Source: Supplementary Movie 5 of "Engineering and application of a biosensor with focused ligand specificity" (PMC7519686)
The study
The authors work on a transcriptional biosensor in the bacterium Corynebacterium glutamicum. In the plasmid pSenLys, the regulator LysG senses basic amino acids (L-lysine, L-histidine, L-arginine) and switches on a gene for the yellow fluorescent protein EYFP. They compare this parent sensor with an engineered version in single cells.

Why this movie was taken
It is one of eight movies of cells growing in microfluidic chambers. The title card gives the strain: C. glutamicum ATCC 13032 ΔlysEG (chromosomal lysE and lysG deleted) carrying pSenLys, the parent sensor. Cells first grow in CGXII medium with glucose; in supplemented runs the medium is then switched to one with 3 mM of a dipeptide. Which dipeptide, if any, was used here is not certain (possibly L-Arg-L-Ala or L-Ala-L-Ala). Phase contrast is grey; EYFP is overlaid in yellow and reports sensor output. The chamber is about 50 × 50 µm and 1 µm high, a single cell layer between supply channels. Images were taken every 10 min; the printed clock reads 38.6 h at the end. Scale bar 10 µm. The movie opens with a title card.

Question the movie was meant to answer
How do individual cells with the parent sensor grow and fluoresce under this condition, and how alike are they?

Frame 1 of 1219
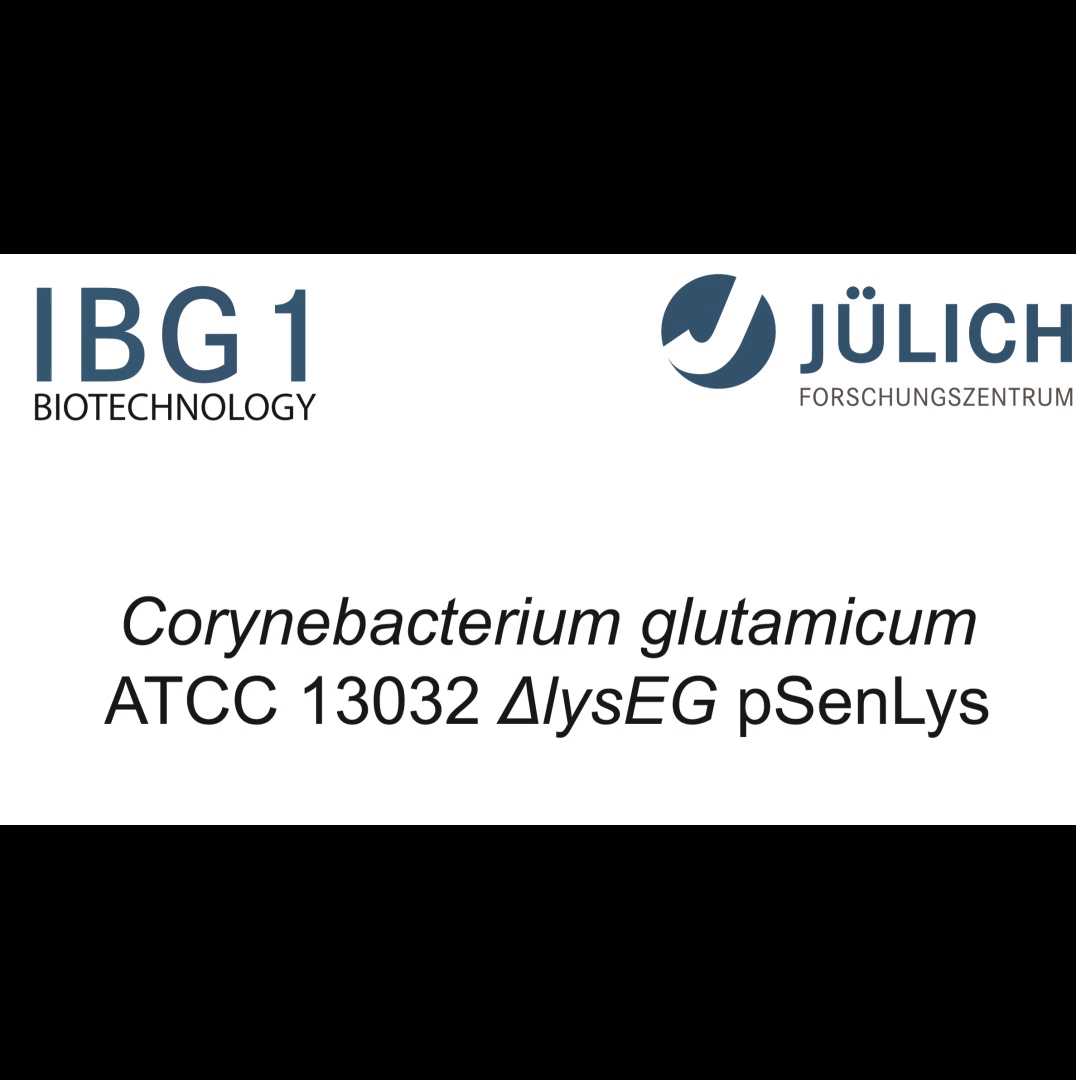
The system is *Corynebacterium glutamicum*, a rod-shaped soil bacterium, here carrying its amino acid sensing circuit on a plasmid. LysG is a LysR-type activator. In wild-type cells, when it binds L-lysine, L-arginine or L-histidine, it turns on *lysE*, whose product exports lysine and arginine and so prevents a harmful build-up. In pSenLys, the same regulator drives EYFP instead. This strain lacks chromosomal *lysE* and *lysG*, so the plasmid supplies the only LysG and cells cannot export basic amino acids through LysE. Cytosolic levels should therefore feed strongly into the reporter. If a dipeptide is supplied, cells would import it and peptidases would cut it inside; an arginine-containing one should activate LysG, whereas Ala-Ala should not do so directly.

EYFP is probably long-lived, so a cell's brightness would reflect synthesis balanced against dilution by growth and division. In other work, *C. glutamicum* elongates at its poles and its daughters snap into a V, so relatives should stay close in the single-layer chamber, letting us compare growth and output between lineages.

The frame is only the title card confirming the strain as ΔlysEG pSenLys. It shows no cells, so their starting number, growth and sensor state are still unknown.

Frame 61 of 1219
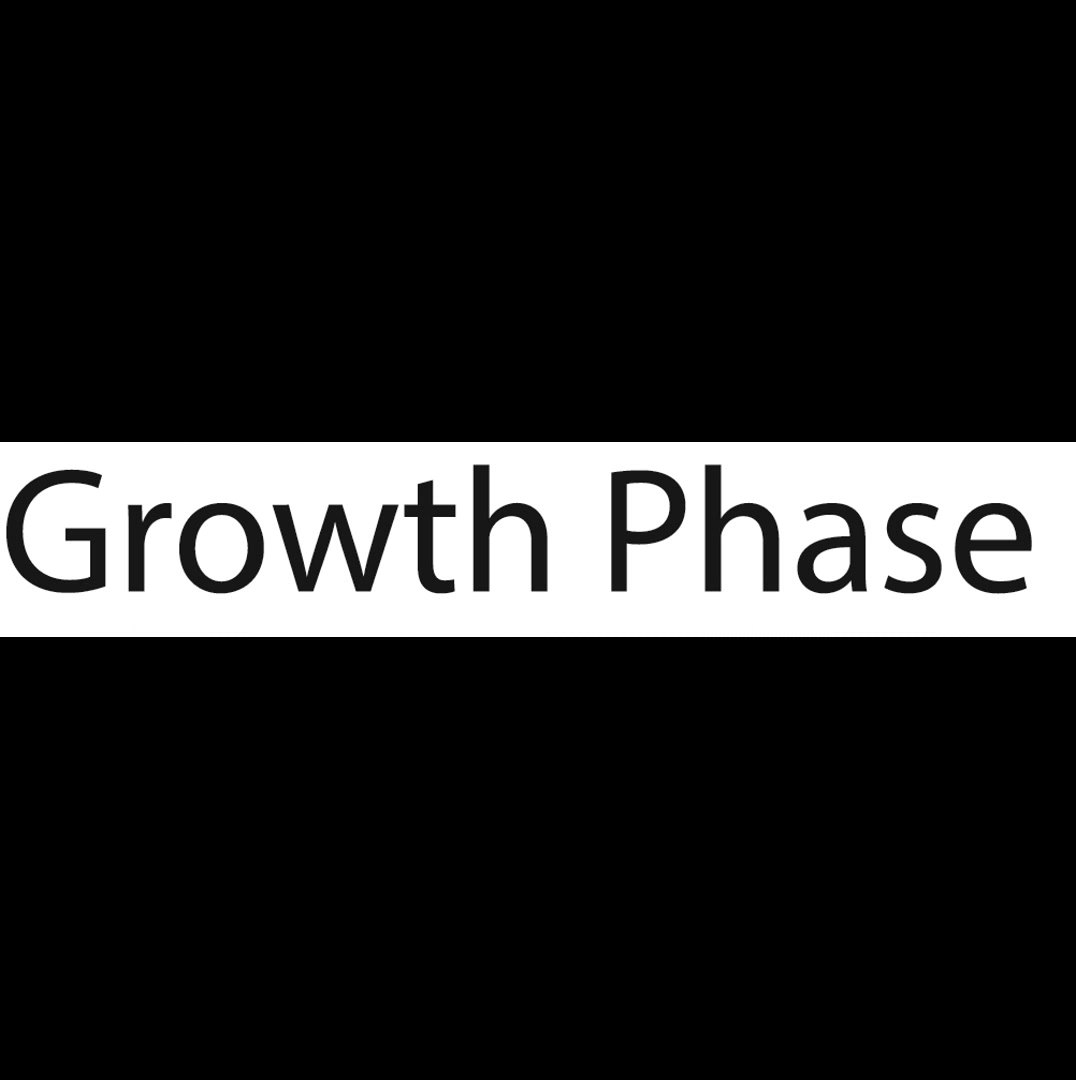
The cells are about to be shown in their growth phase, which by the background is CGXII with glucose and no dipeptide. A phase label suggests that a second, different phase follows, but does not say which supplement, if any, it contains.

In this minimal medium, the bacteria must build every amino acid from glucose and ammonium. In other work on *C. glutamicum*, lysine together with threonine inhibits aspartokinase, and arginine inhibits its own pathway, so internal pools stay modest as growth draws them into protein. With little effector for LysG, EYFP should probably start low, giving each cell its own baseline. Uneven brightness at this stage would point instead to differences in plasmid copy number, basal promoter activity, amino acid pools or growth rate, or to EYFP inherited from the preculture.

No cells are visible yet, so growth and sensor output remain untested.

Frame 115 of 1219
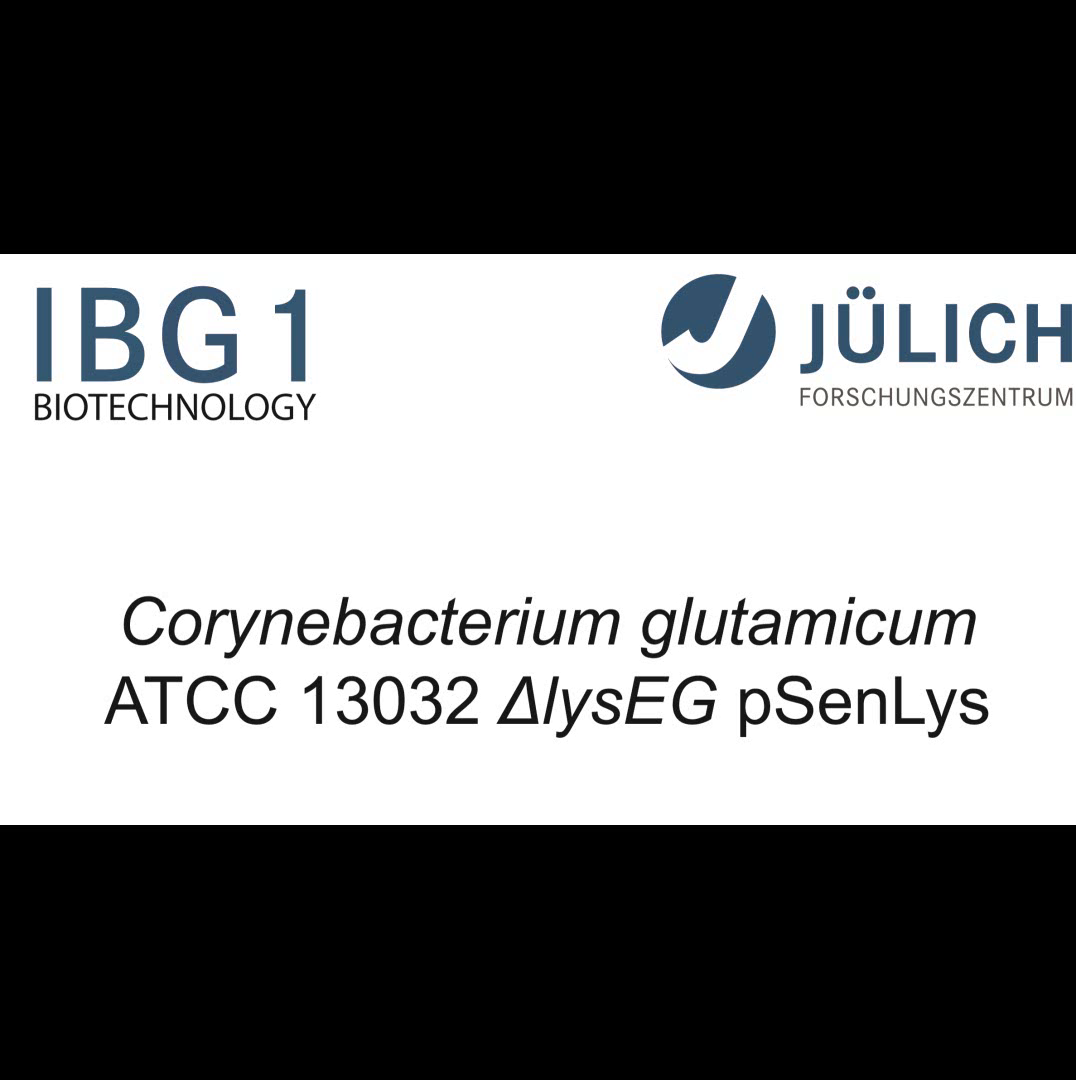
The bacteria are still out of view, so this interval says nothing about how they grow or whether LysG is driving EYFP. The strain card has returned after the growth-phase label and again gives ΔlysEG pSenLys, so the genotype under test is unchanged: parent sensor, no chromosomal *lysG*, no LysE exporter. It names no dipeptide, so the later medium remains uncertain.

My earlier remark that cells were about to be shown was premature, since the label is followed here by another card. The label also cannot date the start of growth, because these cards carry no experimental clock. The first chamber image will have to supply the founder number and the baseline EYFP of each cell, against which any later rise or dilution can be judged.

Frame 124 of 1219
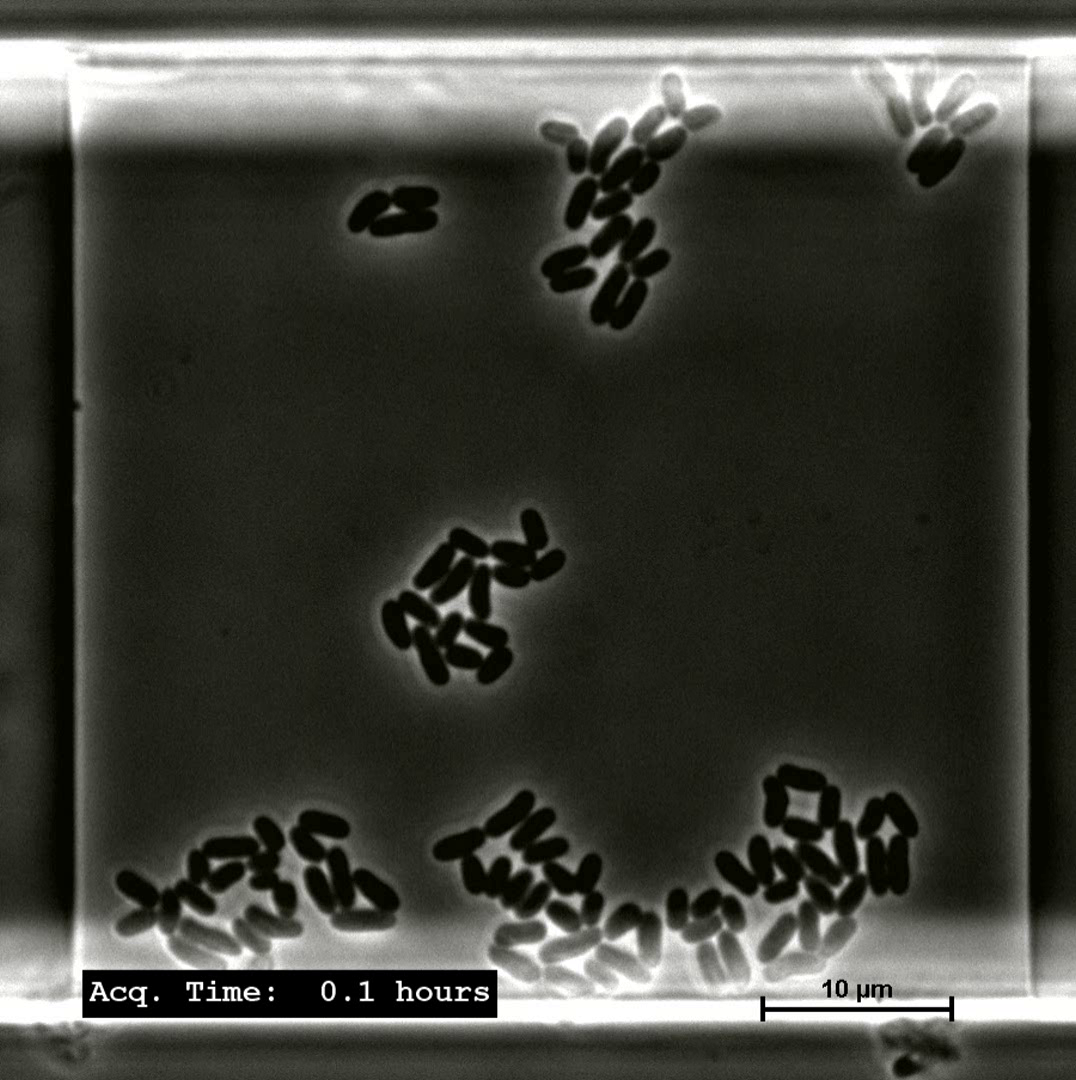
The bacteria enter the record already as an established population: roughly a hundred short rods, about 2 to 3 µm long, in separate clusters of about four to more than twenty. If each cluster came from one cell, that means about two to five divisions before the clock reads 0.1 h, though some cells may have been loaded as clumps. The number of founders, which I expected this image to supply, therefore cannot be read from it.

Many neighbours meet at angles in Vs, open squares and side-by-side pairs, as expected if daughters snap apart after division but stay joined or close. Cells beside the supply channels look pale only because of the edge optics, not lysis or sensor activity.

No cell shows EYFP above background, so LysG is driving little output at display sensitivity. That fits low basic amino acid pools in growing cells, and gives a uniformly dark baseline. Most of the chamber is free, so crowding should not yet limit growth.

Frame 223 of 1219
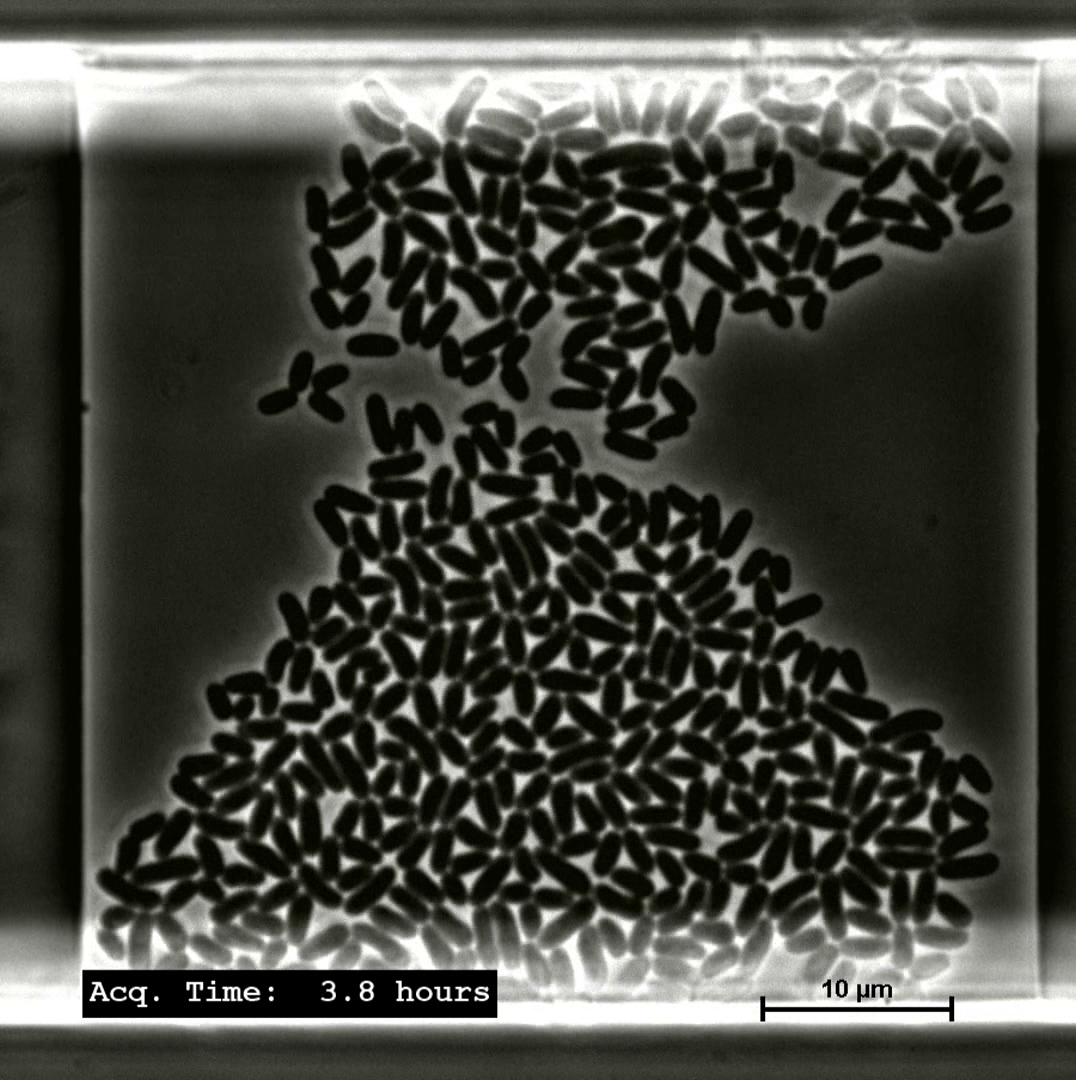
The population is growing steadily on glucose while the sensor stays silent. The isolated central colony goes from about 17 cells to roughly twice that between 0.1 and 1.8 h, a doubling time of about 1.5 to 2 h, and the chamber now holds several hundred cells. That fits healthy growth in minimal medium, so losing *lysE* and *lysG* is no obvious burden here. Any chamber-wide rate is a minimum, because blurred cells at the channel mouth are probably being pushed out and washed away.

Growth and repeated V-shaped separations push neighbours outward: the lower colonies join by 1.8 h, the central one merges with them by 2.5 h, and the upper ones fuse later. Cells in the packed interior keep a size and shape similar to those at the edge, giving no sign of starvation.

No EYFP appears in any cell. Since the baseline was already dark, dilution is not hiding a visible starting signal; LysG is probably short of effector, as biosynthesis matches demand.

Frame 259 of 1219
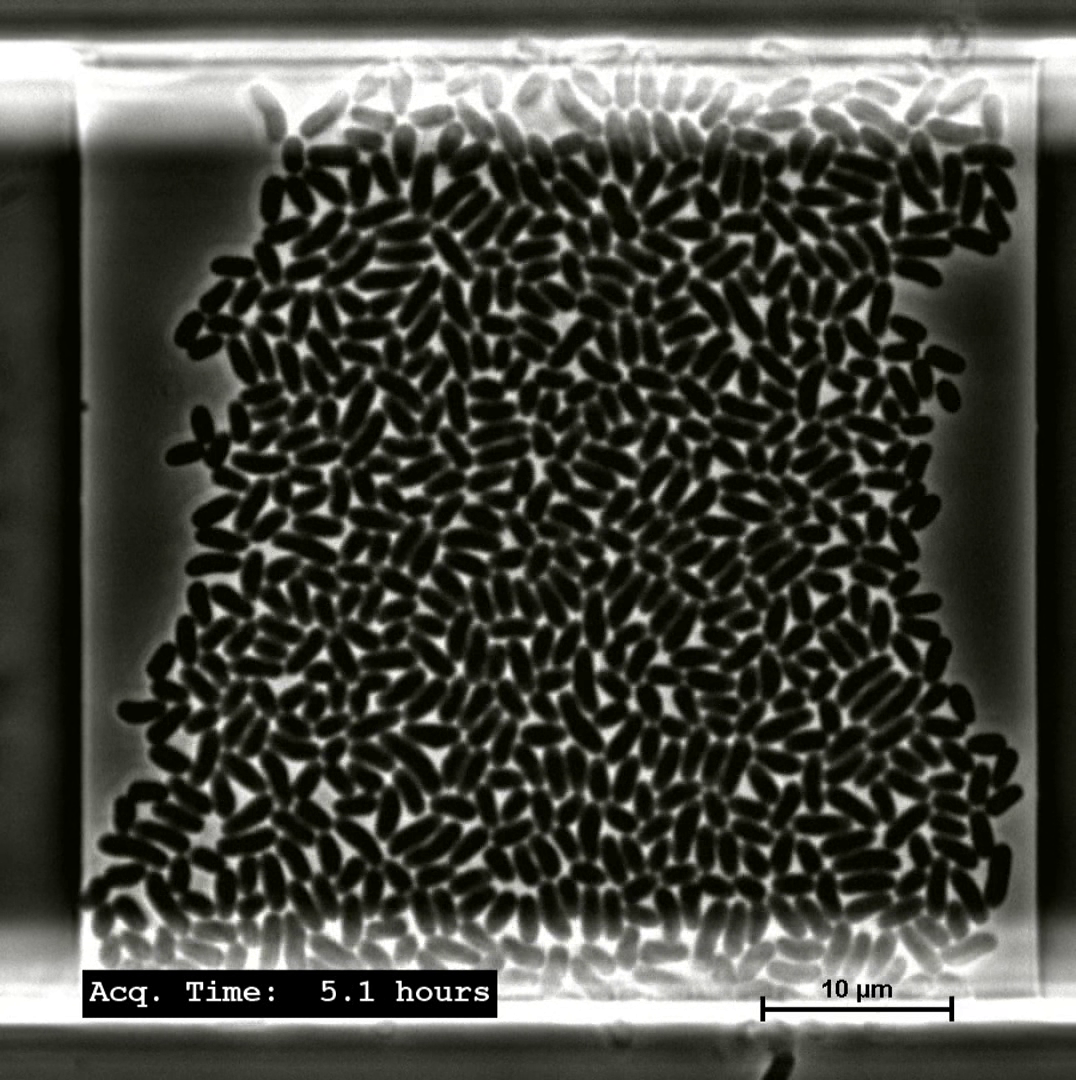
The bacteria keep dividing and have joined into one monolayer spanning the chamber from channel to channel. The upper and lower colonies, still apart at 3.8 h, touch by 4.1 h and absorb the small group of cells beside the gap. The neck between them then widens from about 20 to nearly 40 µm by 5.1 h. That is faster than a 1.5 to 2 h doubling alone would give, so growth above and below is probably pushing cells into the neck and out sideways into free space, while others at the channel mouths are pushed out. Only side strips remain empty, and once they fill, growth must be balanced mainly by loss into the channels.

Interior cells remain plump rods without swelling or filaments, so glucose and oxygen probably still reach them. No cell shows EYFP, so neither crowding nor close contact activates the LysG circuit, and the lineages remain alike in having output too low to see.

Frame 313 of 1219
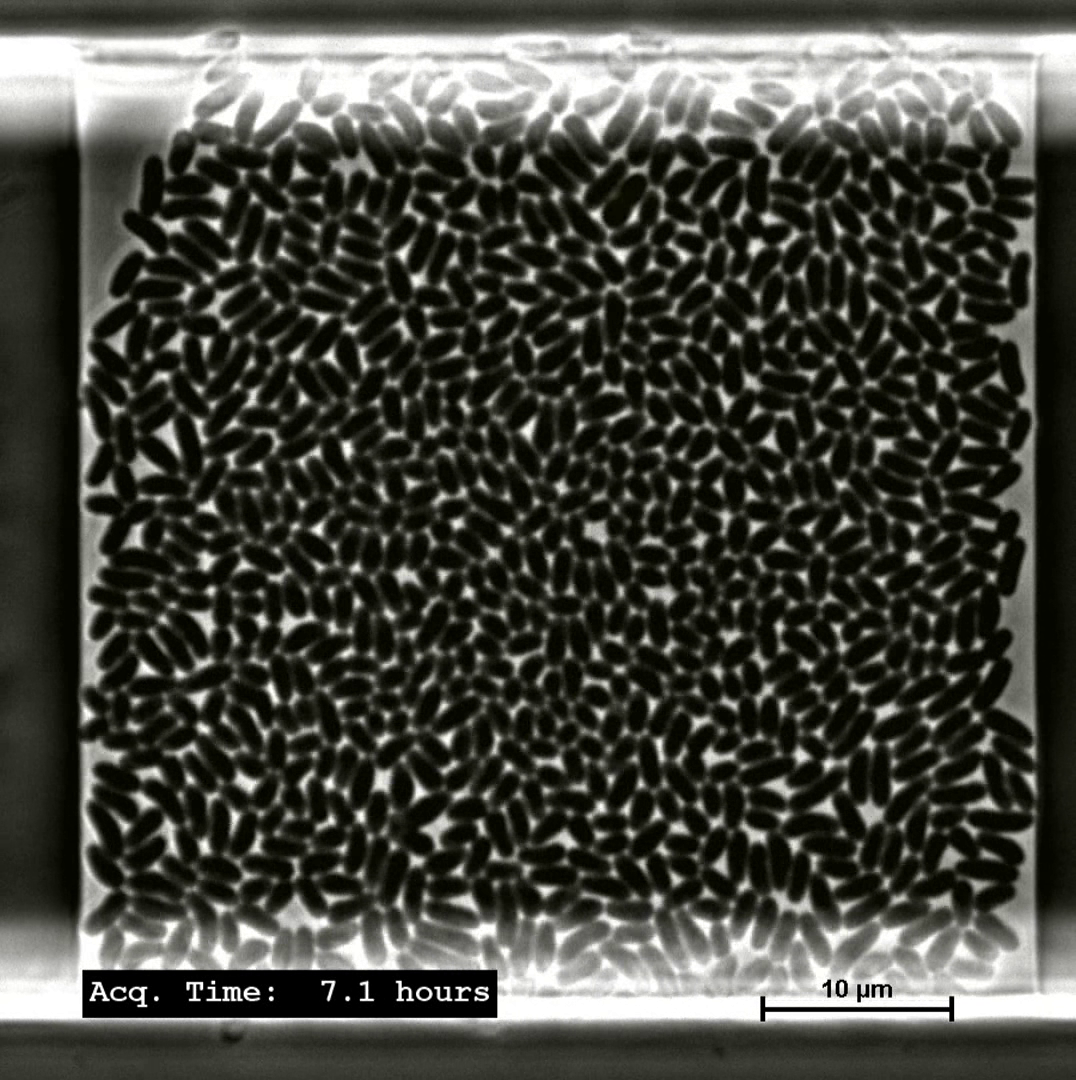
The population has nearly filled its chamber, and cells far from the channels are now dividing to a smaller size. The side strips close by about 6.8 h, apart from the upper corner and a thin gap along one wall. Occupied area rises only by roughly a fifth in 2 h, much less than the earlier doubling time would give, so many cells must be leaving through the channel mouths, growth must be slowing inside, or both.

From about 6 h, central cells begin to shorten. By 7.1 h their median length is about 1.7 µm and about a quarter are under 1.5 µm, while cells nearer the channels keep a median near 2.1 µm. This changes my earlier reading of a uniform, well-fed interior. Outer cells probably use up oxygen, glucose or another nutrient before it diffuses inward, so inner cells elongate less between divisions. Upright tilting could shorten some outlines, but the low roof limits it.

No cell shows clear EYFP, so this size gradient has not visibly raised LysG output.

